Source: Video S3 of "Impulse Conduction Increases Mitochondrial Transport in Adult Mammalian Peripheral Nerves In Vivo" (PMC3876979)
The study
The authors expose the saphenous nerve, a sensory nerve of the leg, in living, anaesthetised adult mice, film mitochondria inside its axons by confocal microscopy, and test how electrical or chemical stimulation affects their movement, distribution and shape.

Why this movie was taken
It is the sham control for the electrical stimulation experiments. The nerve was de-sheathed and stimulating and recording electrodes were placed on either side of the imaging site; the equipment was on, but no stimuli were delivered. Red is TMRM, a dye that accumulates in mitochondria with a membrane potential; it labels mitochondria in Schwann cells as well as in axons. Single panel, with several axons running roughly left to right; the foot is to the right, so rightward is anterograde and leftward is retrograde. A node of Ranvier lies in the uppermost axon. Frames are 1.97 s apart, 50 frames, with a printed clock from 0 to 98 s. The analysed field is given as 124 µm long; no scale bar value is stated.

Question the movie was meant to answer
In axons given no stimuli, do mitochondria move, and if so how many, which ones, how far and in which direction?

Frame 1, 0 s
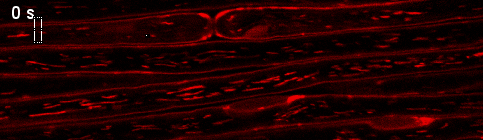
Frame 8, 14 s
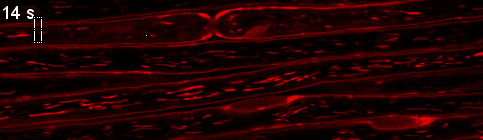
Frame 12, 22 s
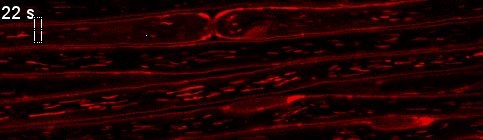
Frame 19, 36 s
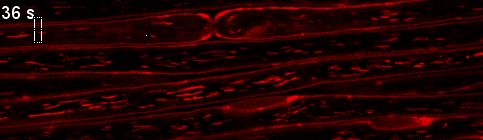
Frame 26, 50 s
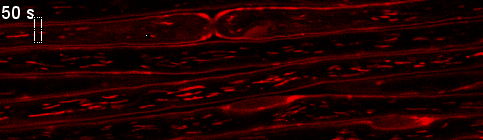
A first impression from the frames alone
The set of lit mitochondria is largely replaced within 98 s, mostly without transport. Seen: at 0 s the obvious mitochondria include the long rod by the window and bright rods far footward of the node. By 98 s the long rod and one far footward rod are dark, while sites near the window, beside the node and footward of it have lit up in place. Only dim, small mitochondria visibly travelled. Inference: in this fibre a snapshot of TMRM does not give the mitochondrial population, so counts, density and length measured from TMRM can change without movement, fusion or fission. This affects how a sham control should be read.

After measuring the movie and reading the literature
Mitochondria in one nerve fibre blink in place
In one unstimulated mouse nerve fibre, about half of the visible mitochondria differ between the start and end of a 98-second film, mostly because single mitochondria abruptly lose or gain a voltage-sensitive dye signal without moving.

Two tests the voltage reading needs could not be run: there is no potential-independent label in these movies and no laser-dose series. A third, a rise in surrounding dye as a mitochondrion darkens, gave no consistent result.

The observation itself holds, in one axon. In the fibre with the node, 6 of 14 lit profiles at the start were dark at the end, and 8 of 14 at the end had not been lit at the start. The next axon lost 4 of 30 and the rest of the field 3 of 76. 'Largely replaced' describes this fibre, not the nerve.

By my unblinded reading of kymographs, 10 of those 14 changes happened in place. A mitochondrion stays put, then goes dark or bright within one to three frames in all ten events traced. One new profile arrived by transport, two crept in, and one original shifted and faded. Three sites went off and came back during the film. The long rods that went out never relit, so for them flicker and lasting loss cannot be told apart.

Focus is the serious rival. Against it, myelin brightness and sharpness stay flat and both extinguished rods tested leave a faint residue in place. For it, one steady neighbour changed by 10-15% in the opposite direction at two events, and the long rod has no steady neighbour closer than 17 um. I put membrane potential at 75% and focus at 17%. The trigger is untested; illumination of TMRM is a plausible contributor.

Other movies help only a little. In the 1 Hz movie many mitochondria darken in place by eye, but focus was not excluded. The naive movie gives 12 of 126 switching sites by a detector whose error rate I did not measure, against 15 of 171 here. The 50 Hz movies are too busy or too sparse to decide.

The paper does not discuss blinking in the passages I read, though its 1 Hz kymograph in Fig 1C shows block-like switching; its sham kymograph looks mostly continuous. Length and number were measured on TMRM. Here one bright span reads 13, then 23, then about 12 pixels, as neighbouring stretches light at different times. The spacing measure is partly protected, because mitochondria had to be present in three frames.

The kind of event is known: TMRM fluctuations in cultured neurons and light-induced flicker in myotubes. What is left as new is the setting, and a contrast between neighbouring fibres seen in one field.

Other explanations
1) Single mitochondria leaving or entering the focal plane: for, one label only, slow faders, events bunched at frames 11-12, opposite changes in a neighbour of x384, long rod lacks a close control; against, myelin and most neighbours flat, residual in 2 of 2 rods, returns to the same spot at 3 sites. A residual could also be an out-of-focus image. 0.17 as main cause. 2) Lateral transport between frames: for, x180 arrives along a path, and two rods light at x388-397 as the x413 rod fades about 5 um away; against, that rod leaves a residual and 10 of 14 changes show no path. 0.05. 3) Fission or fusion as main cause: does not darken a whole rod in place. 0.02. 4) Bleaching, drift, splices, saturation: mean steady, drift <=0.5 px, 0.18% saturated, no repeats. <0.01.

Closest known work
Nearest opened: PMC3587568 (passages), spontaneous TMRM fluctuations of individual mitochondria in cultured hippocampal neurons at nM and uM dye, citing the same in brain slices. PMC4244163 (passages): TMRM illumination induces reversible flicker by pore opening in myotubes, every 2 s, abolished by cyclosporin A. PMC6160719 (passages): saphenous axons in vivo with TMRM, persistent depolarisation in inflammation and deliberate photo-damage; no flicker in the passages read. Abstract only: PMC4802380, redox and pH transients of single mitochondria in intercostal axons with genetic sensors; PMC9146742, TMRM photon stress in cardiomyocytes. Left as new: only the setting, adult sensory axon in vivo with TMRM, and the contrast between one fibre and its neighbours (n = 1 field).

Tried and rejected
Dye halo around extinguished mitochondria: not consistent. First automated step map mixed moving and switching objects and counted clock digits. Its replacement, one-step changes at stationary sites, gave 15/171 in the main movie, 10 of the 15 in the uppermost axon; it missed sites plain by eye (x155, x167, x384), and its false-positive rate was not measured, so percentages between movies are rough. S4: p98 fell 137 to 98 and p20 17 to 13 over the whole field, with the node still visible at the end; mass depolarisation or focus, unresolved. One search returned nothing relevant.

